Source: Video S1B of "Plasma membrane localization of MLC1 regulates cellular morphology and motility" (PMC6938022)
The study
The authors express the human membrane protein MLC1, whose gene is mutated in a rare childhood white matter disease, in COS-7 cells (a monkey kidney cell line). They compare wildtype MLC1 with two patient-derived mutants (P92S and S280L) and with GFP alone, and examine cell shape, the actin cytoskeleton and cell movement.

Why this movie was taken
It is one of four matching live recordings used to follow single cells; this one shows wildtype human MLC1 fused to GFP, in transiently transfected cells. Green is the GFP signal, so it reports where the MLC1-GFP protein is and which cells express it; untransfected cells are not labelled. It is a single panel. Frames are 15 min apart (4 per hour), and the printed clock, read as hours:minutes, runs from 00:00 to 13:45. A blue line drawn over the cell is probably its tracked path; the caption does not explain it. No scale bar is shown.

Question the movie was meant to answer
How does a single cell expressing wildtype MLC1-GFP move, and what does its outline do, over several hours?

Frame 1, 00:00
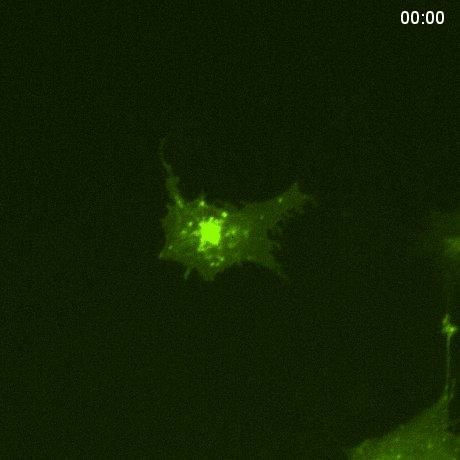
This COS-7 cell, a fibroblast-like kidney cell, is making human MLC1, a multi-pass membrane protein normally concentrated in astrocyte endfeet and cell contacts. Newly made MLC1-GFP should pass through the ER and Golgi and travel in vesicles to the plasma membrane, with some returning through endosomes. The cell moves by polymerising actin to push out protrusions, anchoring them through adhesions, and pulling in its other edges with myosin. The recording asks how a cell carrying wildtype MLC1 balances these processes, for comparison with the mutants and GFP alone.

At the start the cell is spread and multipolar, with no single dominant front. It holds a long, thin, beaded process on one side, a broader tapering arm on the other, and short spikes along a scalloped margin. The concave edges between the points suggest a cortex under tension between adhesion sites, though one frame cannot tell growing extensions from retraction fibres. MLC1-GFP is densest in a compact, saturated central mass, probably Golgi and recycling compartments or overexpressed protein held there, surrounded by puncta that are probably vesicles. Fainter signal reaches the cell's tips, consistent with some protein at the surface. A neighbouring expressing cell also bears a long, thin process.

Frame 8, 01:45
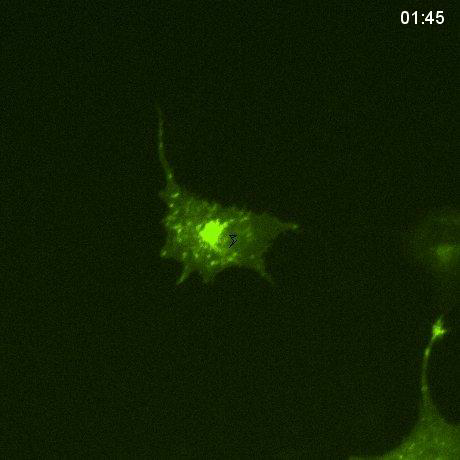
The cell is redistributing its protrusions without travelling: the short, zigzag track and nearly stationary central mass show little net movement. Between 00:30 and 01:00 the broad arm collapses into a shorter, narrow point at a lower angle, probably because its adhesions released and actomyosin pulled the sheet in. Its tip then holds brighter MLC1-GFP, perhaps vesicles or membrane gathered into less area.

The long process changes little at first, then lengthens from about 01:15 by roughly a fifth of the cell's length and straightens. Its tip advances away from the body, which favours true extension over a retraction fibre, whose tip would stay put, although better filling with MLC1-GFP could exaggerate the growth. Microtubules may support such a long shaft, but they are unlabelled.

MLC1-GFP puncta become more numerous across much of the body, including the cytoplasm near that process's base but not only there. Vesicle traffic toward the growing side is therefore possible but not singled out; whether vesicles supply membrane there is a guess. The opposing pulls of the remaining anchored points may keep the body in place.

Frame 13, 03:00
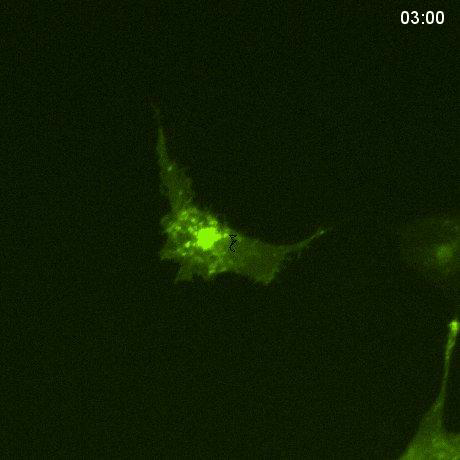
The cell is becoming bipolar, drawn out between two arms while its body stays almost in place, as the barely lengthened track shows. The short arm advances steadily and becomes a slender process. Its tip moves outward, so it truly extends, but between 02:30 and 03:00 the margin behind it also sinks inward, thinning its shaft. That deepening concave edge suggests actomyosin tension between two anchored ends.

The long process makes no lasting tip advance. Instead, from about 02:00 its base widens into a thin sheet with fine spikes, probably actin-driven spreading along the shaft, though withdrawal of the neighbouring edge helps expose it. Several spikes on the opposite margin shorten or merge into the sheet.

MLC1-GFP puncta become sparse in the short arm's half and cluster around the central mass, perhaps through dynein-driven transport. Both extending regions hold few puncta, which weakens my earlier suggestion of vesicle traffic toward the growing side; the faint signal there could be surface MLC1.

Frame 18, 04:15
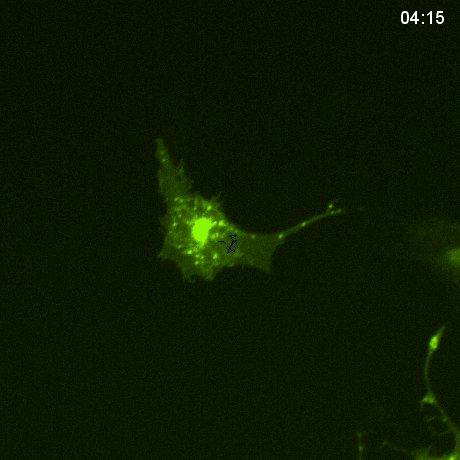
The cell trades one protrusion for the other, with little body movement. The long process loses its thin end between 03:00 and 03:15, then holds a blunt tip, which suggests sudden adhesion release and recoil rather than steady withdrawal. Its spiky basal sheet survives, so attachment there probably stops further collapse.

The opposite arm keeps lengthening, thins, and forks at its tip by 04:00. The fork probably reflects two competing sites of actin-driven growth. The narrowing shaft also fits tension between its anchored tip and the body.

MLC1-GFP puncta appear at this arm's base by 03:45, then along its shaft and at the fork. This suggests vesicle transport on microtubules into the established arm, and reopens the idea I had weakened; because they arrive after extension began, they did not obviously start it.

The track gains only a short jog away from the arm. The neighbouring cell's broad base withdraws, leaving a thin, beaded process and fine strands, probably retraction fibres.

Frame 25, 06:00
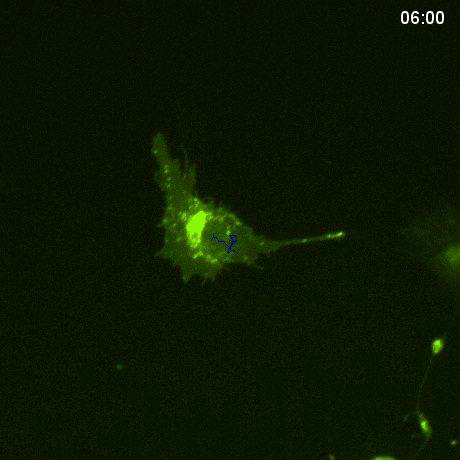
The cell has stopped lengthening its outstretched arm and is drawing in the sheet at that arm's base, while rebuilding the opposite side. The fork resolves into one tip by 04:45, then MLC1-GFP puncta gather near the end, consistent with outward vesicle transport. The tip gains little distance but shifts sideways, most noticeably between 05:45 and 06:00, so its anchorage is weaker or more mobile than I implied. Actomyosin tension probably retracts the basal sheet and pulls the shaft straight as adhesions slip or are replaced.

On the opposite side, the surviving sheet widens and sends out longer spikes, and its blunt tip creeps outward, suggesting renewed actin-driven growth. Puncta now line this arm too.

The brightest MLC1-GFP mass elongates against a rounded, dim region, probably the nucleus, ringed by puncta; this juxtanuclear position supports a Golgi or recycling compartment. The track adds only a small step toward the rebuilding side, so reshaping still far outpaces travel.

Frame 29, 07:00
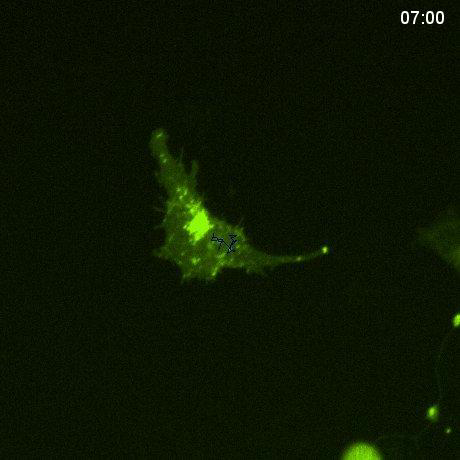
The outstretched arm has begun to retract, swinging sideways as it shortens. Its tip drifts inward over the hour, with the largest step between 06:45 and 07:00, suggesting slipping or turning-over adhesions rather than the abrupt release of the other arm. MLC1-GFP condenses into a bright spot at the tip, probably gathered membrane or vesicles held in a shrinking end.

The arm's base widens again as spikes and a thin web spread along one flank, while the margin facing the opposite arm sinks inward. This lopsided remodelling probably shifts the base and bends the shaft; the curve shows that my picture of tension pulling it straight was too simple.

The opposite arm keeps a rounded tip and advances only slightly. The juxtanuclear MLC1-GFP mass rounds up by 06:45, then lengthens again by 07:00, with bright puncta gathered between it and that arm. The secretory and recycling compartments may be orienting toward the more stable side, though the body barely moves: the track adds only small jogs.

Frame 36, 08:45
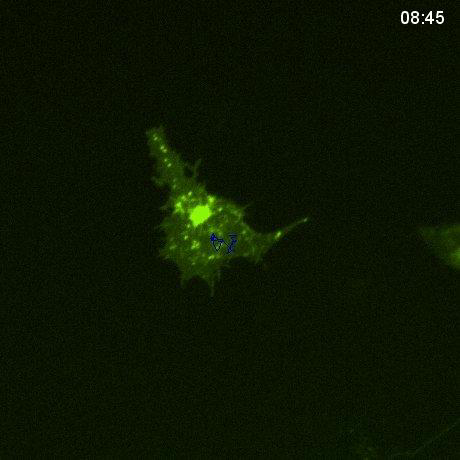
The cell draws in its outstretched arm, then holds what remains, while its body spreads. The arm shortens and swings sideways until about 08:00; its tip then holds to 08:30 and edges outward a little by 08:45, with the shaft straight. Slipping adhesions probably gave way to firmer anchorage, with actomyosin tension keeping the shaft taut and perhaps slight renewed growth at the tip. The base remains a broad, webbed triangle, so probably part of the arm has merged into the body's sheet.

The margin between the two arms fills outward, and the opposite flank advances with new spikes late on, consistent with actin-driven growth on several sides. The second arm keeps its length but gains a blunter tip and a row of MLC1-GFP puncta, possibly vesicles on microtubules.

The bright tip spot breaks up by 07:15 and puncta lie along the shaft, favouring mobile vesicles over trapped membrane. The juxtanuclear mass shrinks, rounding up by 07:30, and puncta surround it widely, weakening my suggestion that these compartments were orienting toward one arm. The track only loops locally.

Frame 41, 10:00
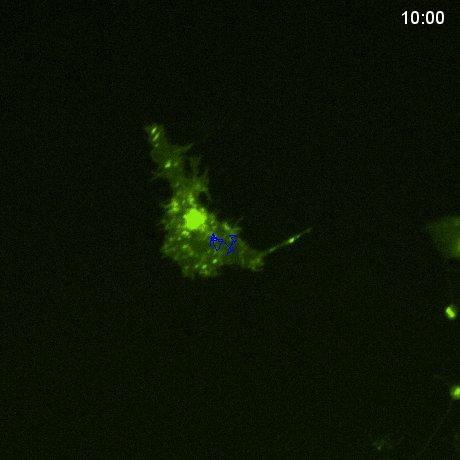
The cell is contracting its body sheet while keeping both arms, reversing the earlier spreading. From about 09:15 the margin between the arms sinks inward, and the flank opposite loses its longest spikes and draws closer to the centre. Actomyosin tension is probably winning over protrusion where adhesions are weakest.

The outstretched arm's base first fills toward the tip, then withdraws into a small, knobbly end by 10:00. This exposes more of the thin shaft, while the tip only shifts slightly, so the shaft lengthens mainly by losing its web rather than by growing. The straight shaft and nearly fixed tip support the anchorage I proposed, although MLC1-GFP puncta still change position along it.

The second arm holds its tip and grows branched spikes on its inner flank, with streak-like puncta near the end, possibly moving or tubular vesicles. The juxtanuclear mass rounds up and shifts only slightly, while the track adds little beyond local jogs: contraction is not yet becoming travel.

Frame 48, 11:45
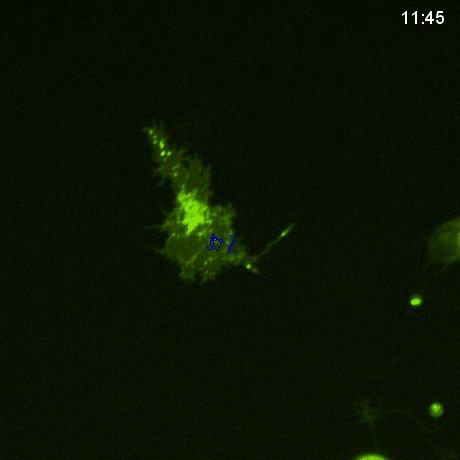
The cell is pulling some of its internal MLC1-GFP stores together while its margin keeps remodelling. The juxtanuclear mass begins to enlarge soon after 10:00, first along the margin between the arms, and by 11:15 to 11:45 it is a larger, irregular cluster, while puncta thin out across the body sheet, most clearly by 11:30. The shift is modest: the share of signal close to the mass rises from about 40 to 45% by 11:15. Vesicles probably move inward, perhaps by dynein on microtubules, and gather around Golgi or recycling compartments, though the compartment itself may also open. The cell's margin stays equally sharp, so a large focus shift is unlikely. The second arm keeps a row of puncta near its tip, so the clearance is not cell-wide.

The outstretched arm's tip creeps inward until about 11:15, then holds, so its anchorage was less firm than I proposed. Its basal web shrinks to a small point holding a bright punctum. Meanwhile the margin between the arms refills with thin, spiky sheet, probably renewed actin-driven growth, reversing the earlier contraction. The track adds only small local loops.

Nearby, two small, bright MLC1-GFP bodies drift, one meeting a fine strand until about 11:15. They resemble the two swellings left on the neighbour's thinning process and are far smaller than a cell, so they are probably pinched-off pieces of it rather than dying cells.

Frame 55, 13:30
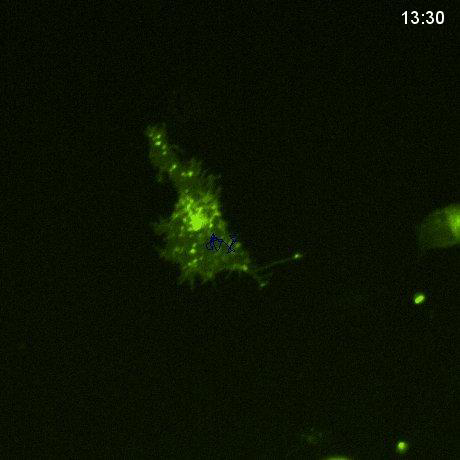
The cell loosens its MLC1-GFP cluster again while its outline settles into a triangle. The juxtanuclear cluster shrinks between 12:00 and 12:30 to a compact core surrounded by separate puncta and short streaks. The body sheet stays sparse until about 13:00 and regains its puncta only by 13:15 to 13:30. The inward gathering was therefore reversible, consistent with vesicles or tubules moving both ways on microtubules. The share of signal close to the core barely changes, however, so most of the protein loosens locally rather than spreading through the cell.

The margin between the arms loses its spiky bulge by about 12:30 and straightens into a taut edge, probably as actomyosin tension overcomes the newest, weakly attached protrusions. The outstretched arm's tip drifts, then swings clearly sideways between 12:30 and 13:15, so the hold I reported was temporary and its adhesions slip or are replaced. Its basal point extends into a separate thin spur, leaving two fine prongs at that corner.

The second arm's tip becomes blunter, and puncta spread back along its length. The track adds little: the cell keeps reshaping around a nearly fixed centre.

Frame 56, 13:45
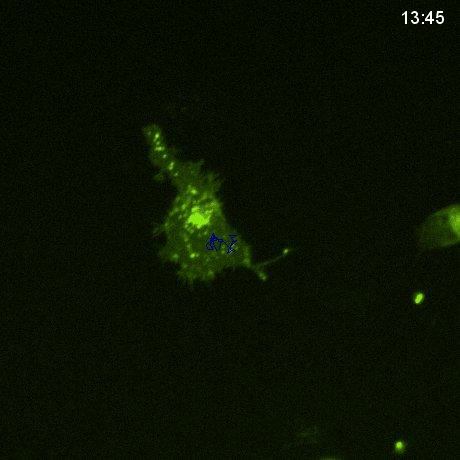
The cell ends the recording by reeling in its outstretched arm while its centre stays put. That arm's tip moves inward in this single interval, while the neighbouring spur swings slightly toward it and shortens little. The adhesions at this corner are therefore still slipping, probably under actomyosin pull. The longest spikes on the broad lower margin shorten, while thin, spiky sheet fills out at the second arm's base, so retraction and probable actin-driven growth still run side by side.

The second arm holds its tip, and its MLC1-GFP puncta fall into a clearer row, consistent with vesicles on microtubules. The juxtanuclear core stands out as the surrounding streaks fade, but it does not grow and the share of signal near it falls slightly, so the stores show no sign of gathering again.

Over nearly 14 hours, this wildtype-expressing cell remodels continually, yet its track stays within about a fifth of its own length. Whether MLC1 causes this needs the GFP-alone and mutant cells.

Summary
This COS-7 cell remodels its outline almost continuously while its body stays nearly in place. Actin-driven protrusion, adhesion turnover and actomyosin contraction probably oppose one another on different sides, though none is labelled. Its spread area stays within about 10% of its mean, so gains on one side are roughly matched by losses on another. The cell starts multipolar, then between about 01:45 and 04:15 draws one arm out into a long, thin process; the opposite process lengthens from about 01:15, then abruptly loses its thin end by 03:15. From 04:45 the roles reverse: the shortened side rebuilds as a blunt, lasting arm, and the outstretched arm shortens from about 06:00, pauses, swings sideways and is still shrinking at 13:45. The margin between them fills and withdraws repeatedly, from about 08:45 to 12:30.

MLC1-GFP stays concentrated beside the probable nucleus, likely in Golgi or recycling compartments, or as overexpressed protein held there. Puncta, probably vesicles, spread into both arms, thin out from the body sheet by 11:30 and return by 13:30. Fainter signal reaches the margins, consistent with surface protein.

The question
The movie answers partly. This wildtype-expressing cell barely travels: the track jogs and loops within about a fifth of the cell's length, with its main shift between about 03:30 and 05:15. Its outline goes from multipolar (00:00) to two-armed (04:15, 07:00), then to a triangle with one stout arm and a short, two-pronged corner (13:45). Extension and retraction alternate and often coincide, without producing a lasting front and rear. The track lies off the brightest mass, in or near the dim region that is probably the nucleus, so it probably reports nuclear rather than outline movement. In the matching recordings, the tracked GFP-alone and P92S cells each cross nearly two of their own lengths in the same time, and the S280L cell wanders over a wide, looping path. That contrast fits a less mobile wildtype-expressing cell, but one cell per condition, without a scale bar, gives neither typical behaviour nor proof that MLC1 is the cause.

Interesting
1. MLC1-GFP stores enlarge into a loose cluster near the nucleus (10:45–11:45), then become a compact core with scattered puncta (13:30). This could be reversible, microtubule-based vesicle traffic. Confidence is moderate: the cell's margin stays equally sharp, which argues against a large focus shift, but the share of signal near the core changes by only a few per cent. Fast z-stacks with Golgi and Rab11 markers, with and without nocodazole, would test it.

2. The lasting arm is broad-based and carries a row of puncta (07:00–13:45), while the thin arm slips and shortens. Delivered membrane or MLC1 might stabilise an arm; in HeLa cells, MLC1 expression raised focal adhesion density by nearly 20% (PMC12672979). The thin arm also held puncta and still retracted, so confidence is low. Imaging paxillin and microtubules with MLC1, then blocking transport, would separate cause from consequence.

3. The neighbouring cell withdraws to beaded strands (04:15), a rounded, bright body appears at the field's edge from about 06:00, and two swellings on the strands grow compact as the link between them thins (07:00). Two similar small bodies return from about 09:15, one still meeting a fine strand until about 11:15, so they are probably pinched-off pieces of that process. The neighbour may have rounded up for division, or be stressed or dying from overexpression or light damage. Confidence is low, because it lies partly outside the field and the beads leave view for about two hours. A wider field with a DNA dye, viability dye and caspase reporter would test this.

